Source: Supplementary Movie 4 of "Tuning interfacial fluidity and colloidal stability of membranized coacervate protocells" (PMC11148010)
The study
The authors make cell-free model protocells, which are liquid-like coacervate microdroplets of protamine and folic acid, and coat them with the polysaccharide dextran. They test how the dextran's molecular weight, and its enzymatic digestion, affect the coating and the droplets. No living cells are filmed here.

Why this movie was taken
It tests droplets treated with phosphate, which was added to crosslink the droplet material into microgels, before being exposed to dextranase, an enzyme that cuts dextran into small fragments. The coating is 250 kDa dextran labelled with FITC (green), so green shows where labelled dextran is, whether on droplets or in the surrounding solution. Left panel: FITC fluorescence. Right panel: optical (bright-field) view. Confocal microscope; the clock at top right runs from 0 to 600 s (10 min), and the movie plays at 60 times real speed. The methods state one image every 10 s. Scale bar 10 µm.

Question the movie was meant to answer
After dextranase is added to phosphate-treated droplets, what happens, if anything, to the dextran coating and to the droplets themselves?

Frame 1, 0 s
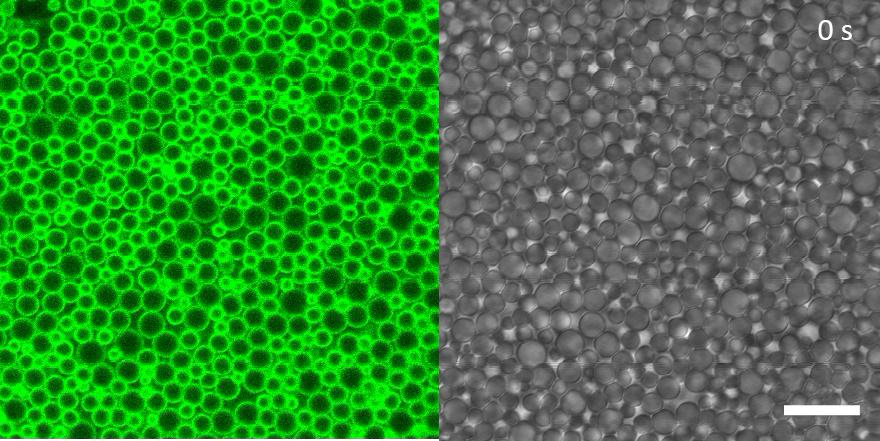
These cell-free protocells are droplets of protamine, an arginine-rich cationic protein, condensed with the anionic small molecule folic acid. The 250 kDa dextran coats their surface, probably held by many weak contacts per chain, and should act as a hydrated steric barrier that keeps liquid droplets from fusing. Phosphate, a multivalent anion, was added to bridge protamine chains and turn the liquid interior into a microgel. Dextranase hydrolyses dextran's α-1,6 linkages, and short fragments should hold to the surface less well. The experiment therefore separates two jobs: if the coat alone keeps droplets apart, losing it should let them merge, whereas a gelled core should stay intact without it.

At 0 s the coat is in place. FITC-dextran forms a closed rim around nearly every droplet and is largely excluded from the interior, so the polymer is interfacial. The droplets, mostly about 2–4 µm across, are crowded yet round and separate, with rims kept between neighbours. Signal in the gaps could be unbound dextran or out-of-focus coats; the diffuse bright patches are probably the caps of droplets above or below the focal plane. Roundness and separation do not yet show gelation, because coated liquid droplets would look the same.

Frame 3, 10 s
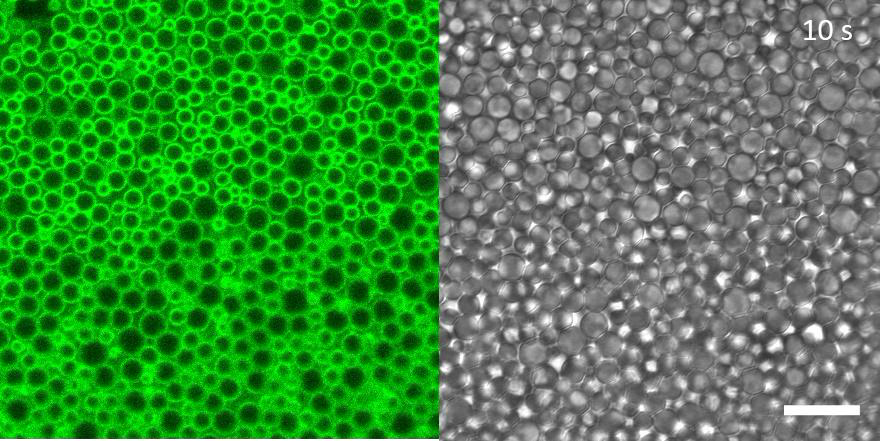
The dextran coat is probably still in place, and the droplet bed is being jolted. Between 0 and 10 s the droplets shift by a few tenths of a micrometre and the bright-field view is briefly disturbed, as mixing or enzyme addition could cause. By 10 s rims in the lower part of the field have lost their sharp outline and droplets there sit as dark cores in a diffuse FITC haze, while those farther up keep crisp, closed rims. Total FITC in the plane has fallen by only about 5%, and the bright-field look of the same lower droplets changes too, so a tilted or shifted focal plane explains the blur better than local coat release. If dextranase had freed much of the coat there, the chains would have to stay exactly where they were shed, which is unlikely.

The droplets do not merge. Recognisable large ones keep their size and neighbours through the jolt. Some look more angular, but refraction out of focus can mimic flattened faces. With the coat probably intact, survival says nothing yet about gelled cores.

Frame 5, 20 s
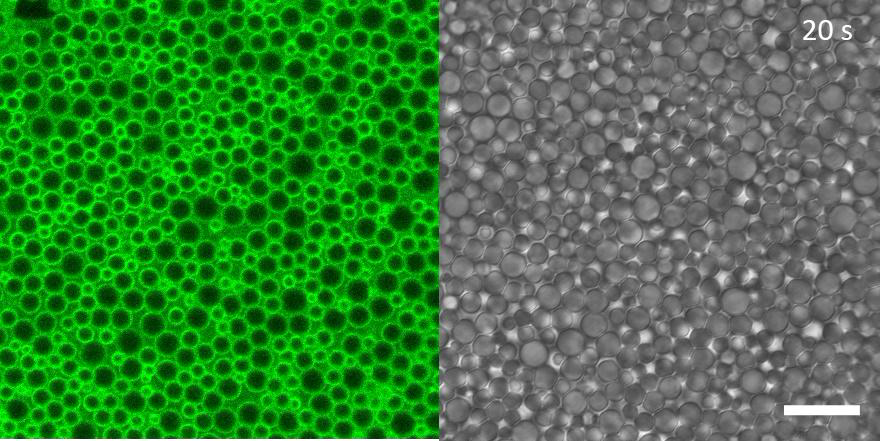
Dextranase is probably just starting to act: the coat still encloses the droplets at 20 s but carries less label. Closed rims stand around the lower droplets as well as the upper ones, so no region has been stripped. FITC in the plane holds level until 15 s and then falls by about 10% by 20 s, nearly evenly across the field. The rims look thinner but keep almost the same contrast against the solution between droplets. An even start fits an enzyme that has already reached the whole field at low concentration, with a few cuts per chain releasing some label while most of each chain stays bound. Bleaching would also dim rims and solution together, although a sudden start after 15 s does not suit it well. The droplet cores remain dark, so any released fragments are not visibly accumulating inside.

The droplets stay round and separate, with recognisable neighbours and no clear fusion. Because much of the coat remains, this does not yet test whether phosphate gelled the cores.

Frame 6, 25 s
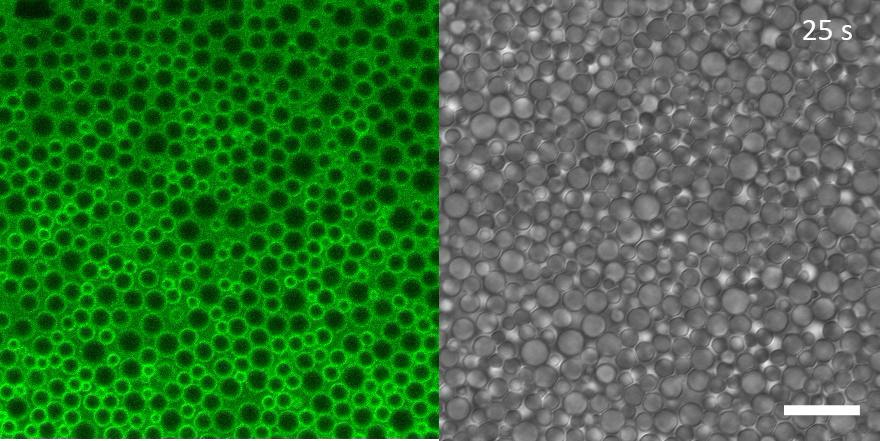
The droplets are losing their dextran coat, now most clearly in the upper part of the field, where many rims have almost sunk to the level of the solution between droplets. Lower down, closed bright FITC rims persist. Dextranase is probably cutting each chain into pieces with too few contacts to hold on, so fragments desorb. The solution in the upper region dims too, which suggests that labelled fragments diffuse or are carried out of the plane instead of building up locally. The top-to-bottom gradient could mean enzyme reached the upper droplets first, but a tilted or shifting focus could also weaken rims and signal together, so it needs to persist to count as a front.

The droplets that have lost most of their rim stay round, dark inside and beside the same neighbours, with no visible fusion. That is a first hint that the phosphate-treated cores may not need a full coat, although residual dextran or slow coalescence could still explain it.

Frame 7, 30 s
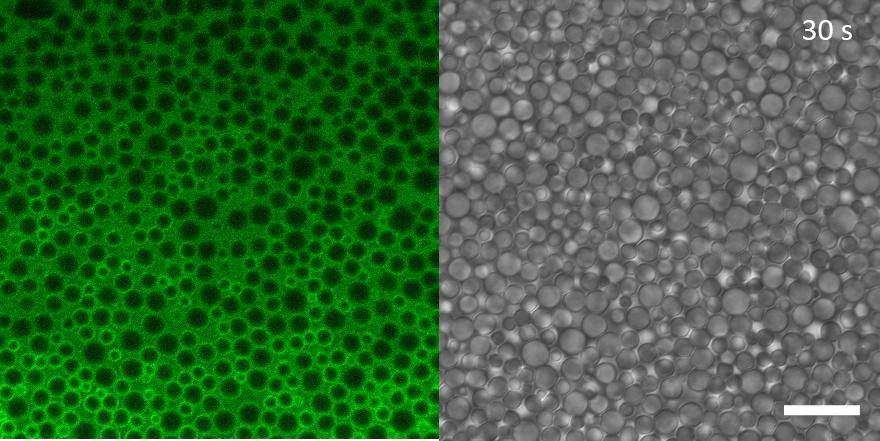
The dextran coat is now coming off the droplets in the middle of the field, so the loss is spreading downward from the region that faded first. Droplets there that still had closed FITC rims at 25 s have nearly lost them, while the lowest droplets keep closed but somewhat weaker ones. Because the gradient persists in the same direction and the bright-field droplets stay sharp, a dextranase front now looks likelier than a focus shift. The loss has moved some 30 µm in about 5 s, faster than diffusion alone would be expected to carry a protein of this size that far. Slow flow, or enzyme descending on the bed as a slanted front, is therefore more likely to be delivering it. The lowest droplets are dimming too, so this is a graded front and not a sharp edge.

The solution between the stripped droplets dims but keeps an even FITC signal, so freed fragments probably spread out of the imaged plane while some remain between droplets. The dark cores show no sign of taking them up.

The stripped droplets remain round, with recognisable neighbours and no clear fusion. This strengthens the hint that phosphate-treated cores resist merging without a full coat, but only seconds have passed.

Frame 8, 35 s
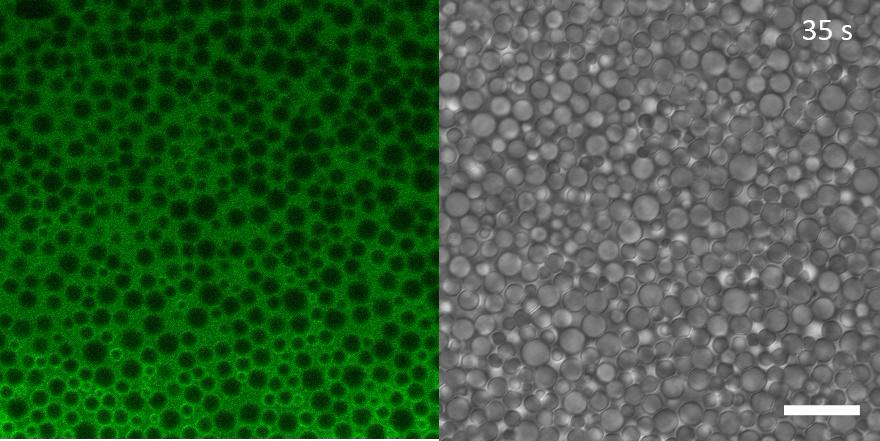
The dextran coat is now gone from most droplets, as the zone of loss moves further down the field. Droplets in the lower middle that had closed FITC rims at 30 s now show as dark cores directly bordering labelled solution, and only the lowest band keeps rims, already weaker. The stripped zone advanced roughly 20 µm in 5 s, a pace that suits dextranase arriving by slow flow or as a slanted front, and cutting the coat within seconds of contact.

A few small droplets inside the stripped zone keep their rims, so release is not perfectly synchronous. Their coats may be denser or more tightly bound, or the plane may cut them nearer a pole, where a given coat looks brighter. The solution around bare droplets still carries an even FITC signal, so some fragments probably remain between droplets, while the cores stay dark.

The newly stripped droplets keep their round outlines and neighbours, with no clear fusion, as expected if phosphate had gelled the cores, though slow coalescence remains possible.

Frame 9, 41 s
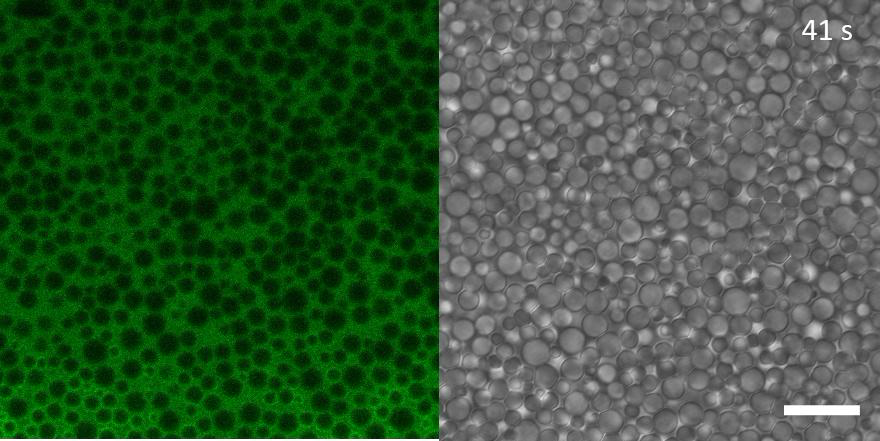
The last dextran coats are now coming off, and the stripped zone has almost reached the lower edge of the field. The small droplets that still had bright FITC rims inside that zone at 35 s have lost them by 41 s, one leaving only a faint trace, so their coats lagged by seconds and did not resist dextranase for long. Only the lowest band keeps faint rims.

The solution between droplets is dimmer than at 35 s but still brightest next to the most recently stripped droplets. That fits fragments being released there and then spreading out of the imaged plane, although bleaching or uneven illumination could contribute. The cores remain dark, so they are not visibly taking up labelled fragments.

The bare droplets hold their size, shape and neighbours in bright field, with no clear fusion even where they touch. Droplets higher up have now gone some 15 s with little visible coat, which modestly strengthens the case for phosphate-gelled cores.

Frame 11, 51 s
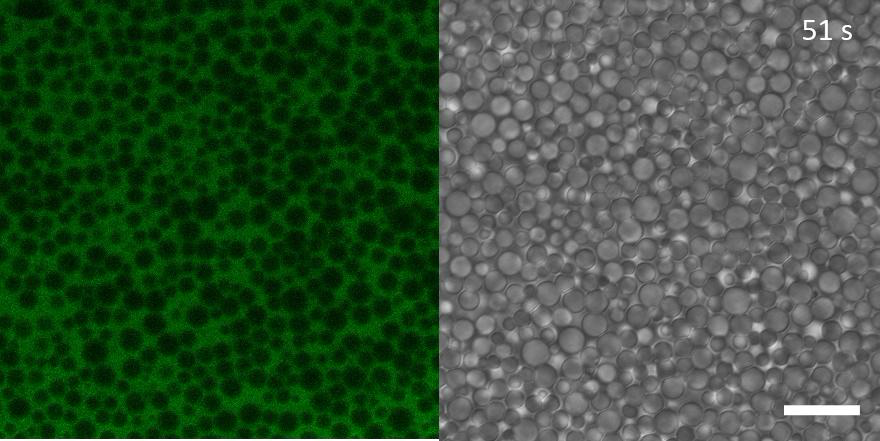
Dextranase has now cleared the dextran coat from the whole field. The lowest droplets, the last with FITC rims at 41 s, have only scattered traces at 46 s and no distinct rims by 51 s. No droplet surface now stands out above the solution, so any dextran still bound is too little to resolve.

The bright zone of labelled solution around those last droplets is fading, though it is still about a fifth brighter than the region stripped first. With no coat left to release dextran, the fragments are probably mixing by diffusion, which is fast for short chains, and spreading out of the imaged plane; bleaching could add to the overall dimming. The cores stay dark, so fragments are not visibly entering them.

Bright field shows the same round droplets beside the same neighbours, without clear fusion. The first ones stripped have now lasted about 25 s in close contact, which favours gelled cores, but the lowest have been bare for only seconds.

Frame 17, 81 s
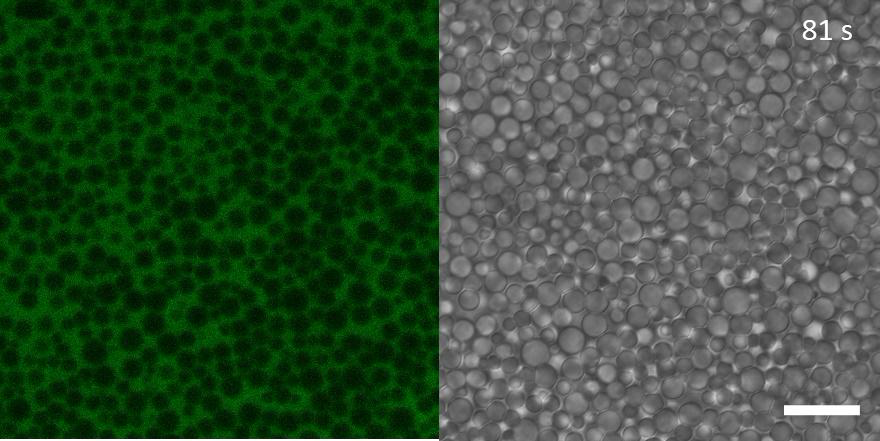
The coat-removal phase is over, and the phosphate-treated droplets are holding as bare bodies. From 51 to 81 s no FITC rim returns. The freed dextran fragments finish mixing: the solution around the lower droplets loses its extra brightness by about 70 s, leaving a nearly even pool. That pool then holds steady, so bleaching is negligible here, and the earlier fast fading was mostly fragments leaving the plane. The cores still exclude most of the label.

Every droplet in the field has now gone at least 30 s without a visible coat, yet in bright field the same droplets keep their size, outline and neighbours, even in tight contact. In the paper's companion movie of dextranase-treated droplets, presumably without phosphate, necked pairs form by about 80–100 s and chains by 130 s, while rims are still visible on their outer surfaces. Residual dextran did not keep those droplets apart, so the stability here favours phosphate-crosslinked cores that cannot flow together. Surface charge altered by phosphate could also contribute, and lack of fusion alone cannot rule that out.

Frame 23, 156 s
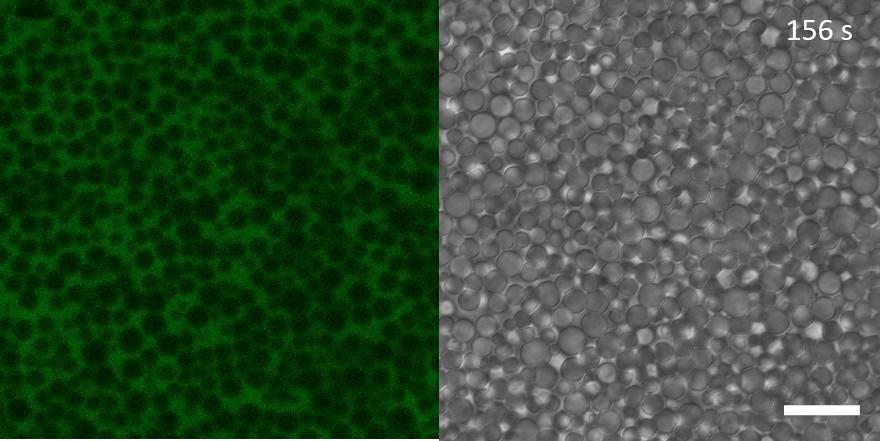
The bare droplets stay separate and in place, with no sign that losing the hydrated dextran layer makes them merge. Over these 75 s the dark boundaries between many touching droplets gradually fade in bright field, mainly in the middle of the field, and the pockets between them stand out more sharply. Neighbours neither draw closer nor move apart while this happens, so a slow focus drift explains it better than droplets adhering and flattening, although slight deformation at contacts would be hard to see. Large droplets that can be followed keep their size, place and neighbours, whereas freely flowing liquid pairs should have begun to round up by now. That further supports cores that resist flow.

No FITC rim returns. The labelled solution holds its brightness to within a few per cent, dipping slightly on one side of the field, so the fragments are neither bleaching nor draining away noticeably. Its edge against the cores softens and the cores brighten very slightly. Defocus could account for both; the change is too small to show that fragments enter the cores.

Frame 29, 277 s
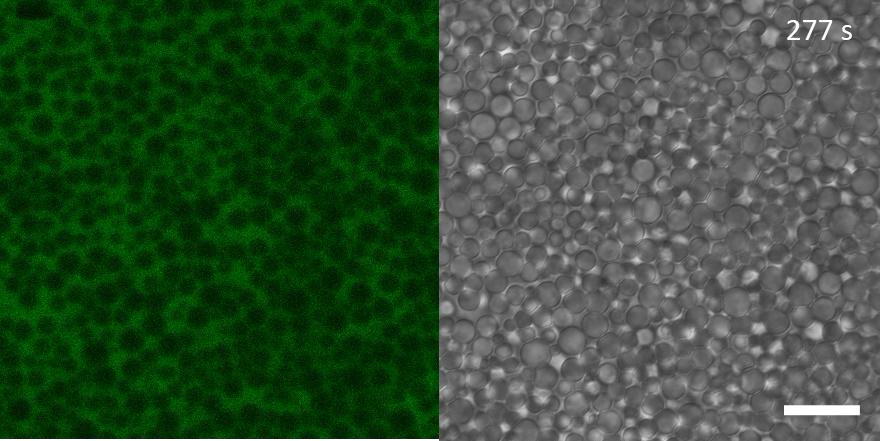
The bare droplets remain separate and show no lasting change in shape or contact over these two minutes. The boundaries between neighbours blur further until about 217 s, then return at 237 s with the same droplets, sizes and contacts, before softening slightly again by 277 s. Surfaces that had joined would not separate so neatly back into the original spheres, so the fading boundaries reflect focus drift and not adhesion or partial joining.

Labelled dextran fragments also dim and then brighten again between the droplets in step with the focus, so that dimming was not bleaching or further dilution. No rim re-forms. The cores still exclude most of the label, but they brighten slowly throughout: by 277 s they read nearly a fifth higher than at 156 s, while the solution is only a few per cent higher. They already read higher at 237 s, when focus is about as good as at 156 s. Some fragments may therefore be starting to enter the gel, although light from solution above and below the cores could add to the rise.

All the droplets have now been without a visible coat for nearly four minutes, many in tight contact. That makes slow coalescence of freely flowing liquid less likely and fits phosphate-crosslinked cores, although residual surface repulsion could still contribute.

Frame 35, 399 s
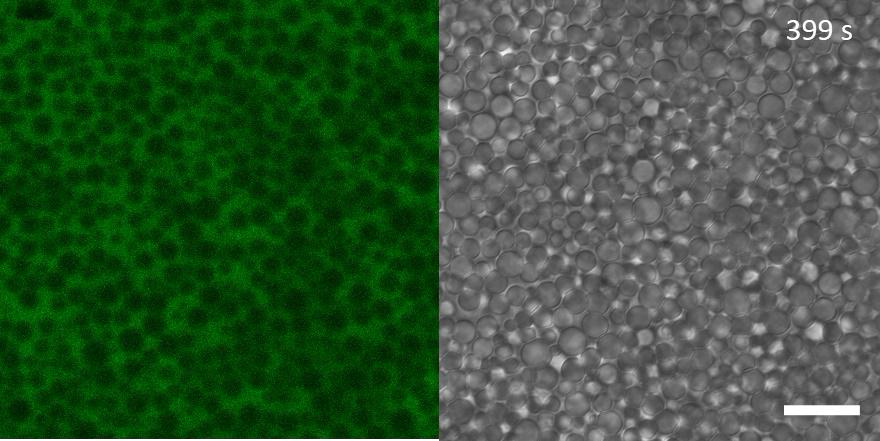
Label is now building up both around and inside the bare droplets. From 277 to 399 s the FITC signal rises by about 15% in the solution and by about 20% in the cores, steadily after a brief pause near 298 s. The bright-field focus barely changes meanwhile, so focus drift does not explain the rise, and bleaching is clearly not dominant. Labelled fragments are probably still mixing in from droplets above, below or beyond the field, and the cores are probably filling slowly from this richer solution; evaporation or instrument drift could also raise the overall signal. The cores remain darker, at about half the solution level, and no rim re-forms.

The bare droplets otherwise stay as they were: a packed bed of separate spheres, more than five minutes without a visible coat. The same droplets keep their outlines and contacts, and none visibly swells, shrinks or fuses with a neighbour. They hardly change place either, although free particles this size should wander several micrometres by Brownian motion in two minutes. The bed is therefore jammed or its surfaces stick together, and since droplets also held their places while coated, packing alone could explain it. Continuous contact gives liquid droplets ample chance to merge, so their persistence again favours phosphate-gelled cores without directly measuring stiffness.

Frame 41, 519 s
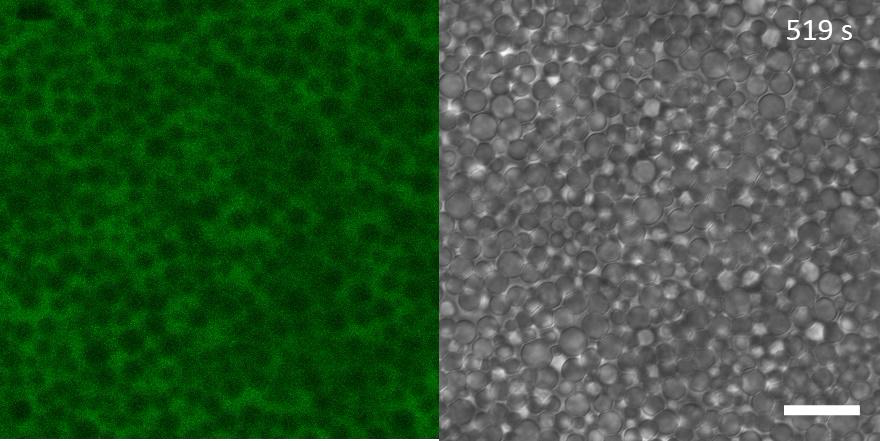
The bare droplets pass another two minutes without visible change in form, which puts the whole field at nearly eight minutes without a detectable coat. The recognisable droplets keep their size and contacts, and none clearly fuses. Small droplets also persist beside large ones without visibly shrinking, so material is not being noticeably redistributed either by merging or by ripening through the solution.

If touching surfaces had joined, surface tension should have begun to round the pairs up. Over this time, even a liquid far more viscous than typical coacervates would probably have shown necks. The cores therefore behave as solids on this timescale, as phosphate crosslinking would predict, unless surface charge keeps the surfaces from joining at all.

FITC-labelled fragments stay between the droplets at a nearly constant level, while the cores keep brightening, by roughly a tenth. The softened contrast at 519 s has two sources: bright-field outlines blur too, so focus drift contributes, but a core rise that continues while the solution levels off fits slow entry of small fragments into the gel.

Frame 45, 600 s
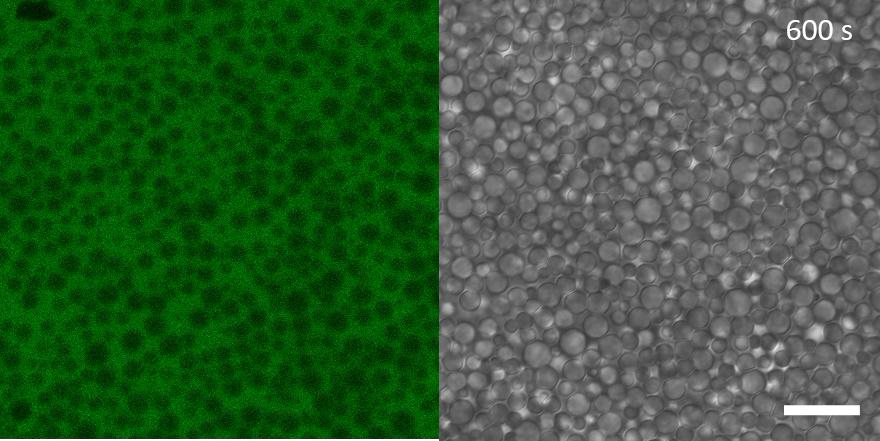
The phosphate-treated droplets end the movie as separate spheres, about nine minutes after dextranase removed their visible coat. In bright field the outlines sharpen again after 519 s, and the same droplets keep their diameters and touching neighbours, with no necks or merged pairs. The arrangement is still that of the first minute after stripping.

The cores do not darken as focus recovers: by 600 s their FITC signal is almost twice what it was soon after stripping, while the solution is only about a quarter brighter, and a non-fluorescent object at the field edge stays much darker than the cores. Labelled fragments have therefore probably entered the gel, though the cores still hold less label than the solution and no rim has re-formed. Between 580 and 600 s the dark cores also look smaller. The droplets are probably not shrinking, since their bright-field sizes hold; the plane has likely moved to cut the spheres away from their equators, which adds some stray light to this last reading.

Coat loss, complete within a minute, is therefore uncoupled from droplet survival. Phosphate crosslinking into microgels is the likeliest reason, but this movie has no untreated droplets for comparison and does not measure core stiffness; surface repulsion also remains possible.

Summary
Protamine, a cationic protein, condenses with folic acid into droplets whose surface probably binds long dextran chains through many weak contacts. Phosphate was added to gel the interior; multivalent anions such as tripolyphosphate can bridge protamine chains (PMC6523134). At 0 s nearly every droplet carries a closed FITC-dextran rim around a dark core. A jolt and defocus blur the lower rims near 10 s. Coat loss begins between 15 and 20 s, is clear across the upper field by 25 s and sweeps downward; no distinct rim remains by 51 s. Dextranase cuts inside dextran chains (PMC7911647), probably leaving pieces with too few contacts to stay bound, and these mix into the solution. From 51 to 600 s no rim returns. In bright field the same droplets keep their size, neighbours and contacts, without visible fusion, shrinkage or dissolution; temporary blurring of boundaries is focus drift. Label does change: after about 240 s it rises in the solution by about a quarter, and the cores slowly brighten to almost twice their level just after stripping, so fragments probably enter the gel. The droplets outlast their visible coat by about nine minutes.

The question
The dextran coat is lost within a minute, and the droplets survive without it. The movie answers this clearly at its resolution: 0 s shows closed rims, 25 s partial loss, 51 s no distinct rims, and 277 and 600 s the same separate droplets in bright field. Why they survive is answered only partly. The paper's companion movie (Supplementary Movie 3), presumably without phosphate, supplies a useful comparison: there dextranase-treated droplets neck together by 80–100 s, form chains by 130 s and a continuous network within minutes, even though dextran still lines their surfaces. That makes a trace of residual dextran a poor explanation for survival here and favours phosphate-crosslinked microgels. Surface charge altered by phosphate remains possible. Neither movie has an inactive-enzyme control or a stiffness measurement, so gelation, and dextranase as the sole cause of coat loss, are inferred.

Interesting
1. Coat loss crosses about 50 µm in about 10 s, roughly 5 µm per second, as a graded front. Enzyme delivery by flow or a slanted front, rather than cutting, may set the local timing. The front is well supported, its cause is not. Labelled dextranase added from the opposite side, with focus lock and a heat-inactivated control, would test this.

2. A few small droplets inside the cleared zone keep bright rims at 35 s and lose them by 41 s. Their coats may be denser, or enzyme may reach them later. Low confidence, because few were seen and their focal position differs. Measuring rim lifetime against diameter in z-stacks would test it.

3. The cores start at about 0.36 of the solution signal and end at about 0.56, rising even when frames of similar focus are compared, while the fused liquid in the companion movie stays dark. Small fragments may slowly penetrate the gel. Moderately sure; light from above and below the cores, and a final shift of the plane, inflate the value. Size-defined FITC-dextrans, with and without phosphate, plus bleaching recovery inside cores, would test this.

